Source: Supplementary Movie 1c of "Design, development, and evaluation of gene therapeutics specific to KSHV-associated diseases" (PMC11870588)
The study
The authors build an AAV8 vector carrying an engineered thymidine kinase (TK) under KSHV terminal repeats and a KSHV lytic promoter, and test it in cells with or without the virus. TK converts the prodrug ganciclovir (GCV) into a DNA synthesis inhibitor.

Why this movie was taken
To follow treated cultures continuously. iSLK cells (a human kidney line) latently infected with KSHV were transduced with AAV8-TR2-OriP-TK and treated, if this is 1c, with GCV (5 µM) and the BRD4 inhibitor OTX015 (200 nM). Single panel: grey transmitted-light image with green overlay. Green is most likely GFP encoded by the KSHV genome, marking infected cells; the caption does not say. Incucyte imaging every 3 h; the printed clock runs from 0 to 3 d 18 h. Scale bar 400 µm; field 0.93 x 0.69 mm.

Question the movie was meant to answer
How do cell number, shape and green signal change, if at all, over about four days of this treatment?

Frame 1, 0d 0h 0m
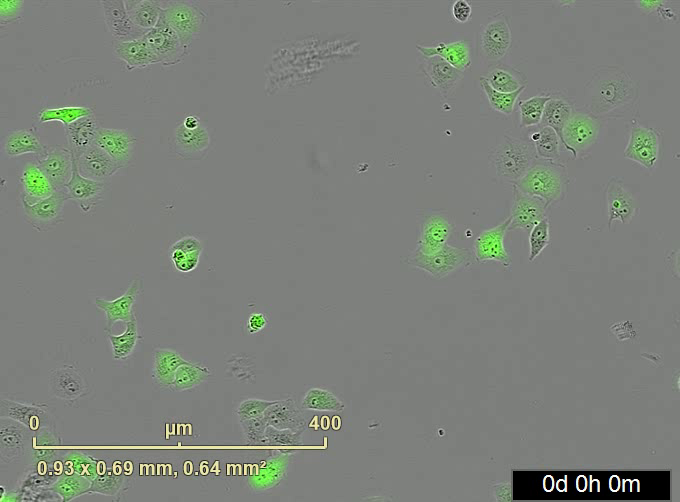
These are human kidney-derived iSLK cells carrying latent KSHV. In latency the viral protein LANA tethers viral DNA circles to host chromosomes through their terminal repeats, so the genome is copied and inherited as cells divide (PMC4740845). The AAV vector exploits this: LANA should act on its terminal repeats, and lytic activators on its lytic promoter, favouring TK expression in infected cells. TK phosphorylates ganciclovir, cellular kinases complete the triphosphate, and its incorporation stalls DNA synthesis, so harm should depend largely on cells replicating DNA. If this is the OTX015 condition, BRD4 inhibition could promote viral reactivation: the BET inhibitor JQ1 raised lytic PAN RNA and viral DNA in SLK-BAC16 cells at 4 µM, although studies at lower doses saw no reactivation (PMC5287475). It could also slow the cell cycle by itself.

At time zero the culture is sparse and mostly healthy: roughly 55 cells lie flat and well attached, singly or in small islands with ample room to proliferate, and many show clear nuclei and nucleoli. GFP varies from bright to barely detectable, probably reflecting differences in viral genome copy number, silencing and cell thickness; in the usual iSLK-BAC16 line it is constitutive (PMC12152104), so it does not by itself report lytic activation or TK. A few compact, granular, rounded cells, some GFP-bright, could be dividing, incompletely spread, stressed or dying, which a single image cannot separate.

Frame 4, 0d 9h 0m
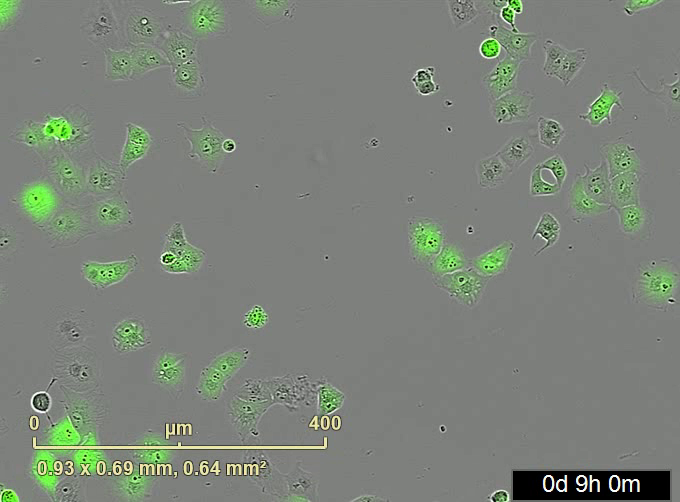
The culture is still proliferating and moving, with no broad collapse over the first nine hours. Cells crawl, exchange neighbours and re-form loose islands, and there are modestly more of them.

Several cells briefly contract into GFP-bright, blebbing clusters around 6 h. At least two of these look alarming but are followed three hours later by attached, spread cells in the same places: a pair around a small gap in the right-hand group and an elongated apparent pair below centre. This fits late division, when daughters often bleb before respreading, better than apoptosis, although the split itself falls between frames. Rounding in this culture is therefore not a sign of death by itself; a cell that stays compact for many hours, like the isolated granular GFP-bright one here, is harder to read.

New smooth, round cells at 9 h may be entering mitosis. GFP brightens when cells round up, probably because they thicken. Ganciclovir toxicity probably lags, since TK must accumulate and the drug enter replicating DNA.

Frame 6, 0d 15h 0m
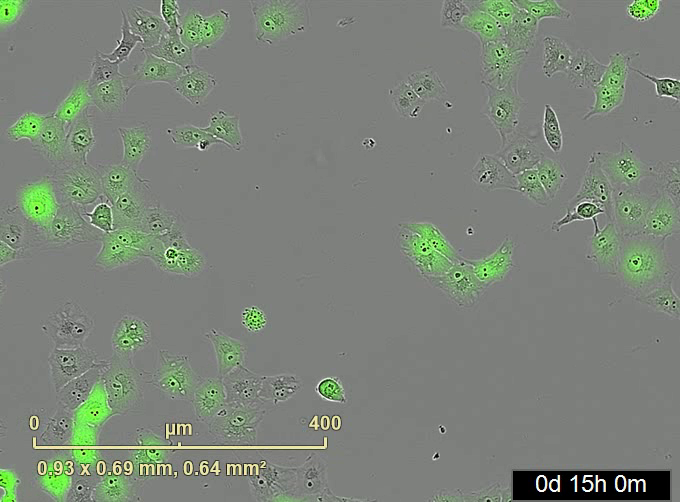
The culture keeps dividing through 15 h, so neither ganciclovir nor BRD4 inhibition, if present, has stopped the cell cycle. Several contracted cells are followed by two spread cells. The round, weakly GFP-positive cell on thin retraction fibres near the scale bar gives way by 12 h to two flat, equally dim cells, and the bright cluster in the upper-left island becomes a bright pair that then separates. The unlabelled-looking blebbing cluster left of the upper-right island also respreads as a pair, and the earlier elongated pair is now two cells, strengthening the division reading.

Matched brightness within pairs fits sharing of GFP and probably of tethered viral genomes. GFP in spread cells shows no culture-wide rise, though a constitutive reporter could stay flat even if some viruses reactivated. Many of these cells may have finished S phase before enough drug triphosphate built up.

The granular GFP-bright cell still has not respread. Another GFP-positive cell contracts by 12 h and remains compact, so delayed mitosis or stress are both possible.

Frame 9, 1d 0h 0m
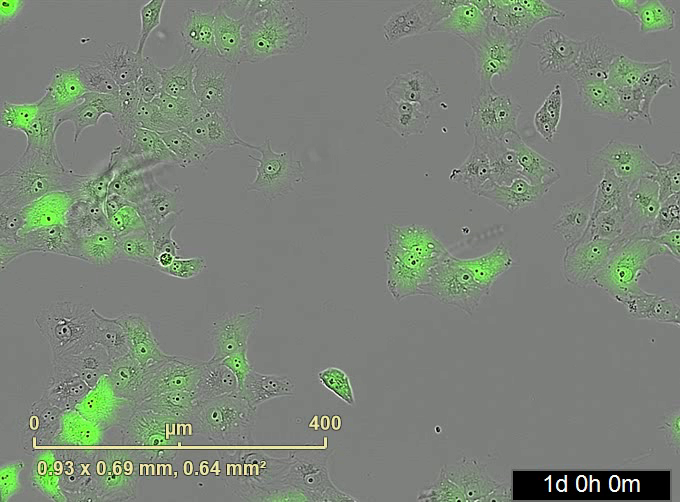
The culture is still cycling at 24 h, with roughly 105 attached cells where about 55 began, close to one doubling. At 18 h a rounded, nearly GFP-negative cell in the lower-left island shows a dark central bar, most likely a metaphase plate; by 21 h flat, dim cells, probably its daughters, fill the spot. A round cell on retraction fibres in the right-hand group likewise gives way to two small, dim cells between 18 and 21 h, and a contracted pair in the upper-left island at 21 h respreads. These cells evidently finished replication and entered mitosis, so any drug block is incomplete. Migration and added cells make the islands more continuous.

The isolated granular GFP-bright cell proves alive: it elongates at 18 h, then a narrow GFP-positive cell, probably the same one, lies against its nearest neighbour and flattens. The other compact GFP-positive cell changes shape without dividing. A small granular round body beside the left island persists and may be a dead cell.

Most clear divisions here involve dim cells, while several of the brightest stay undivided. That could hint at selective slowing, but the sample is small and earlier bright cells divided. GFP shows no general rise within spread cells.

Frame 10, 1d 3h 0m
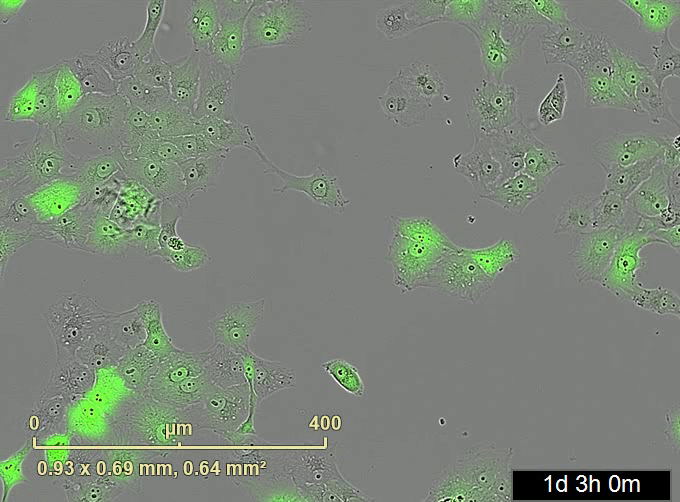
Migration dominates this interval. The lone, weakly GFP-positive cell beside the upper-left island crawls roughly 65 µm into open space while a long, thin tail still joins it to the island, and a narrow GFP-positive cell in the lower-left island stretches a process down between its neighbours. Such movement needs working actomyosin and adhesion turnover, so these cells are not in acute distress.

No rounded cell completes a division here. However, the compact, nearly GFP-negative body near the upper-right island, which has shown two nuclei since about 15 h, now has a sharp line between them, so it is probably two cells pressed together, perhaps daughters slow to spread. Three hours is too short to infer that ganciclovir has begun to block replication.

A moderately GFP-positive patch in the left island has become rough and dark-textured. Out-of-focus material lay across this same spot at 24 h, so debris settling on living cells is likelier than blebbing. Dark, contracted material at the right edge is unresolved.

The round body beside the left island is now coarsely granular, strengthening the dead-cell reading. The compact GFP-positive cell remains intact but poorly spread. GFP still shows no general rise, and the brightest group at lower left remains undivided.

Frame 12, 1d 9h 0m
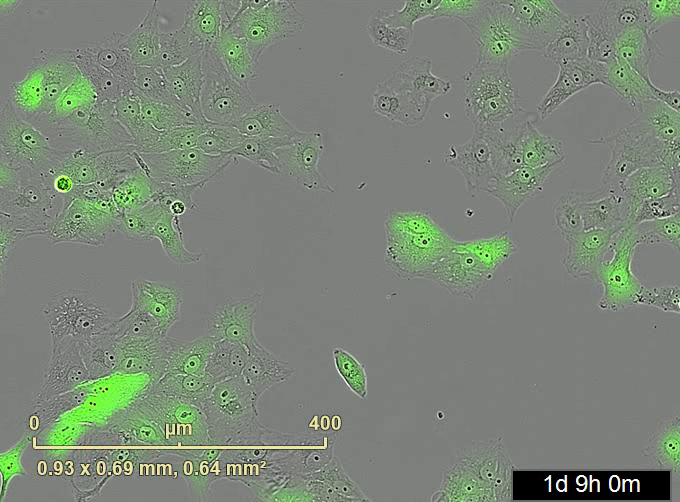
The culture still adheres, migrates and closes gaps, with no collective toxic response by 33 h. The cell that had crawled into open space stays put while its tail shortens and neighbours advance beside it, so the upper-left island now reaches it.

The bright, spread GFP-positive cell in that island, which had not divided since the start, is still flat at 30 h but a compact sphere by 33 h. Mitotic rounding would need actomyosin contraction and loosened adhesion. However, the dark, granular interior and absence of a visible metaphase plate leave early death possible; respreading as two cells would decide.

The rough texture beside it partly clears, leaving an intact, still granular GFP-positive cell beneath, as expected if debris had settled on it. The compact, nearly GFP-negative pair near the upper-right island elongates by 30 h, respreads and joins its neighbours, so its long contraction was reversible. The GFP-positive compact cell remains spindle-shaped. The brightest lower-left group elongates without dividing, and GFP shows no general rise.

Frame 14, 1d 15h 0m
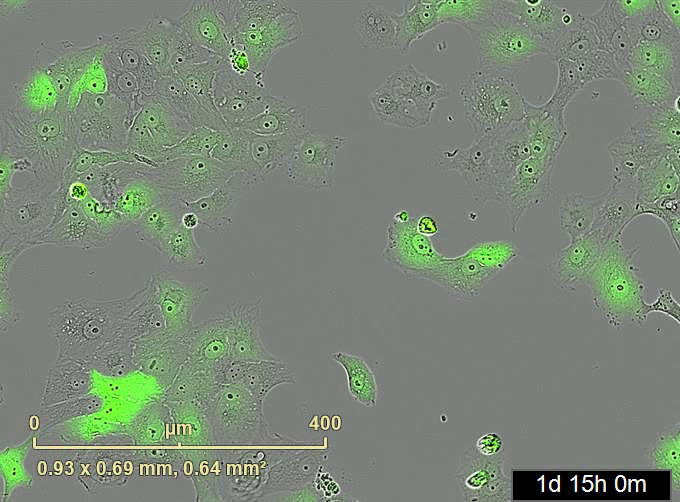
Individual cells now begin to contract while the rest of the culture stays attached and migratory, perhaps the first sign of delayed toxicity. About 95 cells are attached, no more than at 24 h, so division has probably slowed sharply as well. Between 36 and 39 h, a flat GFP-positive cell in the central island becomes a granular sphere beside a smaller round body. This unequal pair suggests fragmentation more than division. Compact or blebbing bodies also appear in the upper-left island and in both groups at the bottom edge, one already contracting by 36 h. Since blebbing cells respread earlier, the new ones could still be dividing.

The sphere formed by 33 h remains round and granular at 39 h. Normal mitosis usually takes about an hour, so arrest or death is now likelier.

Such a lag would suit ganciclovir: elsewhere, incorporated drug often damages DNA lethally only at the next replication. In the companion film that is probably the mock culture, mitotic figures and growth continue at this age, so the slowdown is unlikely to come from the vector or the imaging alone. Most contracting cells are GFP-positive, but thickening inflates brightness.

The spindle-shaped cell partly respreads, arguing against its dying. The brightest lower-left group, apparently three cells, stays flat.

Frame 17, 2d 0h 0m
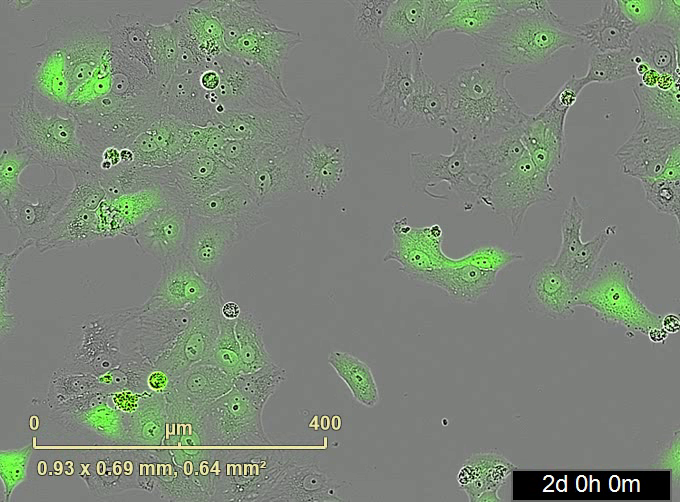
Cell death is now established, striking some of the most GFP-bright cells while most neighbours stay attached. The brightest group, flat through 45 h, abruptly loses two of its three apparent cells by 48 h: they become a granular sphere, a blebbed cluster and a small fragment. Such rapid contraction and fragmentation fits apoptosis, where caspases typically dismantle the cytoskeleton and adhesions. Retained GFP suggests the membranes have not yet fully ruptured.

The sphere formed by 33 h never respreads; it fragments, shrinks and dims, settling that case as death rather than mitosis. The central island's sphere also shrivels and loses GFP, so GFP-poor remains cannot be assumed to come from uninfected cells.

The delay and near-synchronous loss fit replication-linked ganciclovir damage, perhaps in sister cells, but OTX015 toxicity or lytic reactivation remain possible without controls. Survivors still migrate, bridging the two left islands, and I see no clear completed division.

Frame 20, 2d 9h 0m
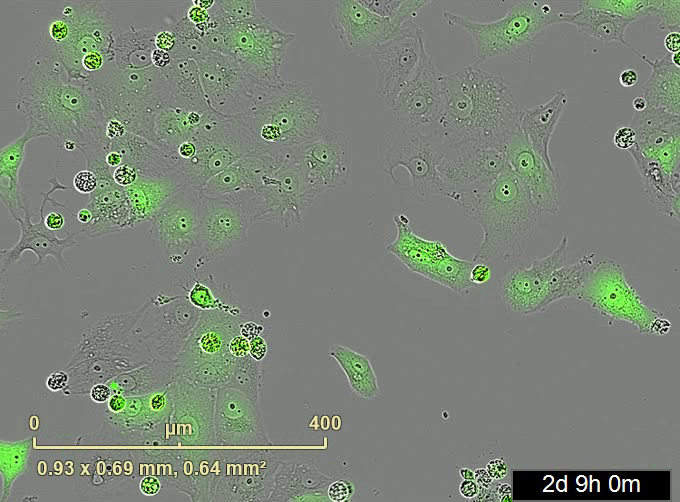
Death now spreads through the culture, outpacing any replacement, since I see no clear completed division. The two brightest neighbours in the upper-left island stay flat through 54 h, then both become granular, GFP-retaining spheres by 57 h, while a dimmer cell between them remains spread. If they are sisters, as their matched brightness suggests, they may have inherited similar TK levels or drug-damaged DNA and reached a lethal point together. The last bright cell of the lower-left group also contracts.

The cell bridging the two left islands collapses just as fast, leaving beaded retraction debris and reopening the gap. In the central group, one GFP-positive cell rounds by 51 h and never respreads, while its companions stay attached.

Brightness does not dictate fate: a bright cell at right remains flat, and moderately GFP-positive cells die too. Several bodies lack GFP, through leakage, absence of virus, or perhaps bystander killing, which TK-ganciclovir can cause elsewhere by passing toxic nucleotides between cells. Because bodies drift and fragment, their number overstates deaths.

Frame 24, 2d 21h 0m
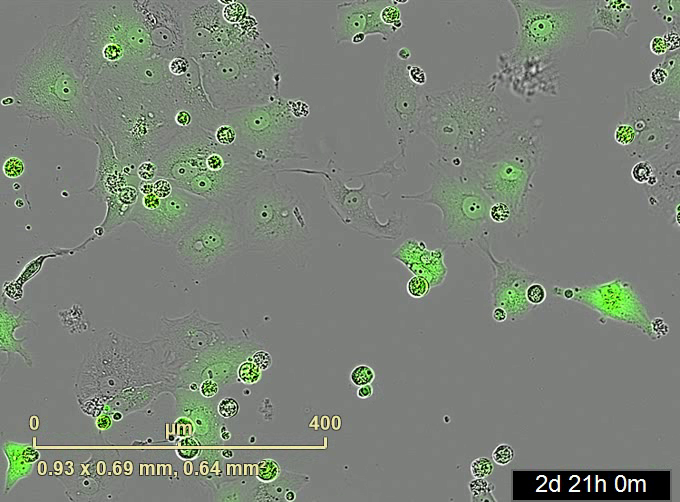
Death continues cell by cell, still with no clear completed division, so the islands thin and separate. The lone elongated GFP-positive cell stays flat through 66 h, then is a granular sphere with a smaller body by 69 h. Such a long stable phase followed by detachment within three hours suggests hidden damage crossing a threshold, as in apoptosis. The two remaining bright central cells part ways: both shorten by 66 h, then one becomes a sphere by 69 h while the other contracts to a ragged outline but stays attached with a visible nucleus. Several GFP-positive cells at the lower-left also round up.

Weakly GFP-positive cells are not spared: a flat one at far left shrinks to a thin body on a long tether after 66 h. Yet two nearly GFP-negative cells in the lower-left island stay spread among dying neighbours, so any bystander killing is incomplete. The brightest right-hand cell also survives. Another dim cell crawls into the central gap, trailing long processes, so survivors keep working motility. Some look broad and flat, perhaps arrested but still growing, or simply filling vacated space.

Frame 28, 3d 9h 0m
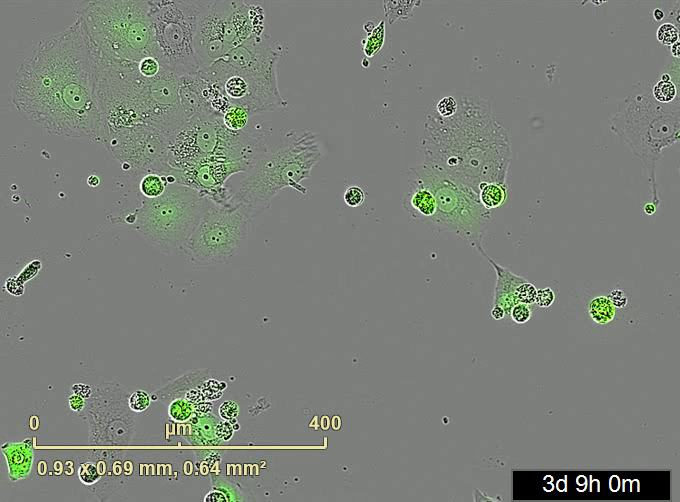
Death continues through 81 h with no clear completed division, and it now takes cells that had outlasted their neighbours. The brightest right-hand cell, spread at 69 h, is a granular sphere on a retraction fibre by 72 h and never respreads. A GFP-positive neighbour in the right-central group stays flat through 75 h, breaks into a cluster of blebs by 78 h, and by 81 h a rounder GFP-retaining body lies there, probably the same cell swelling after apoptotic blebbing.

The contracted bright central cell respreads by 72 h, showing its nucleus, and stays attached through 78 h, until a bright sphere nearby apparently replaces it by 81 h. Transient contraction can thus precede death by hours. The dim cell crawling into the central gap loses its processes and rounds by 78 h, so motility did not predict survival.

Survivors, including a nearly GFP-negative upper-left cell, are broad and flat, some strongly granular around the nucleus. They may be arrested after DNA damage or BRD4 inhibition, or engulfing debris; slower accumulation of damage is also possible.

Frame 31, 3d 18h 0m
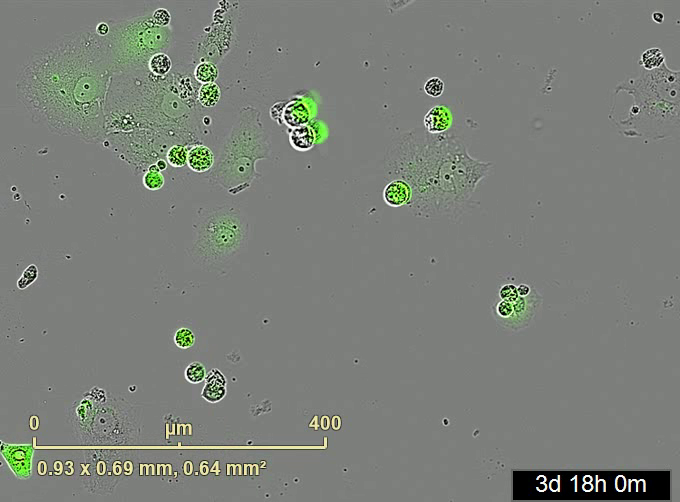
Death continues to the end of the movie, leaving about a dozen attached cells where roughly 55 began and about 105 had grown by 24 h, with no clear completed division. The flat GFP-positive cell in the right-central group stays spread through 84 h, but a GFP-bright sphere replaces it by 87 h. A broad, dim cell in the upper-left island contracts onto retraction fibres by 87 h and apparently rounds by 90 h. The nearly GFP-negative survivor noted there is gone by 84 h, probably as a GFP-poor sphere, so its flat shape marked delay rather than escape.

The bright clump in the central gap probably floated in; its GFP is displaced from the cell bodies because they moved between exposures. Bodies also leave the lower-left cluster, so attached cells measure loss better than spheres.

Survivors range from nearly GFP-negative to the intensely bright lower-left edge cell, so GFP does not predict fate. Asynchronous, delayed loss fits replication-linked ganciclovir damage. Companion films point the same way: the probable mock culture becomes confluent despite the vector, while the probable ganciclovir-only field also loses cells from about 42 h but still holds some 45 at 90 h. OTX015 may therefore hasten or deepen the killing, though OTX015 without ganciclovir is not among the films.

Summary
These iSLK cells appear to carry latent KSHV, marked by GFP. AAV-delivered TK, favoured by LANA and viral activators, should phosphorylate ganciclovir into a nucleotide that damages replicating DNA. The movie shows cell behaviour, not TK activity or DNA damage.

During the first day the cells proliferate. Contracted cells respread as pairs, a probable metaphase plate appears at 18 h, and about 55 cells become roughly 105 in a more continuous culture by 24 h. Migration and spreading continue as clear divisions cease. The first lasting contractions appear at 33–39 h, when attached cells number about 95. A sphere formed by 33 h later fragments, and by 48 h two of the brightest cells have collapsed, establishing death.

From 48 to 90 h, cells typically stay flat for many hours, then contract within one 3 h interval into blebbing or granular bodies, resembling apoptosis; a few contract and respread first. Loss without visible replacement leaves about a dozen attached cells, several very broad. The lag fits replication-linked ganciclovir damage, but does not prove it.

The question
The movie answers the descriptive question clearly, and the companion films narrow the cause. Attached cells roughly double from 0 to 24 h, level off by 39 h, fall to about 60 by 57 h and to about a dozen by 90 h. Compact cells spread and join into islands. Later, many become spheres while survivors flatten and enlarge.

GFP stays heterogeneous. Total signal above background more than doubles by 42–48 h as cells multiply and spread, then falls as they disappear, while GFP per spread area stays level to about 54 h and then declines. GFP is constitutive in the usual iSLK-BAC16 line (PMC12152104), so a flat signal does not exclude reactivation. Rounding concentrates GFP in dying bodies. Both bright and dim cells die, and both kinds survive at 90 h.

If the files follow the order of the caption, the mock culture grows to confluence despite the vector, so the vector alone does not stop growth or kill on this scale. Ganciclovir alone gives delayed deaths from about 42 h and broad cells but keeps about 45 attached cells at 90 h, so adding OTX015 probably deepens the loss. These are single fields, the treatment is inferred, and without OTX015 alone its own toxicity cannot be separated from enhanced TK killing or viral reactivation.

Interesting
1. Bright neighbours die nearly together, by 48 h at lower left and by 57 h at upper left. Sisters may inherit similar TK levels or DNA damage. The timing is clear, the kinship uncertain. Lineage tracking at 10-minute intervals with a TK reporter would compare sisters with unrelated neighbours.

2. Late survivors are much broader, some over 100 µm across, than most starting cells. They may keep growing while arrested, become polyploid, or simply fill vacated space. Equally broad cells appear in the probable ganciclovir-only film, so OTX015 need not be the cause, although a few large cells also arise in the probable mock. I am confident of the enlargement but not the mechanism. EdU, DNA content, γH2AX and p21 measurements, with OTX015 alone, would help.

3. GFP does not predict fate: an isolated GFP-positive cell dies by 69 h, nearly GFP-negative cells also die, and an intensely bright edge cell survives. The isolated death suggests contact is not required. Dim-cell death could reflect silenced GFP, since KSHV reporter genomes can persist without it in other cells (PMC4234296), drug toxicity, or bystander killing through gap junctions (PMC3701623). I am moderately confident. LANA and TK staining, plus labelled virus-free co-cultures with gap-junction blockade, would test this.

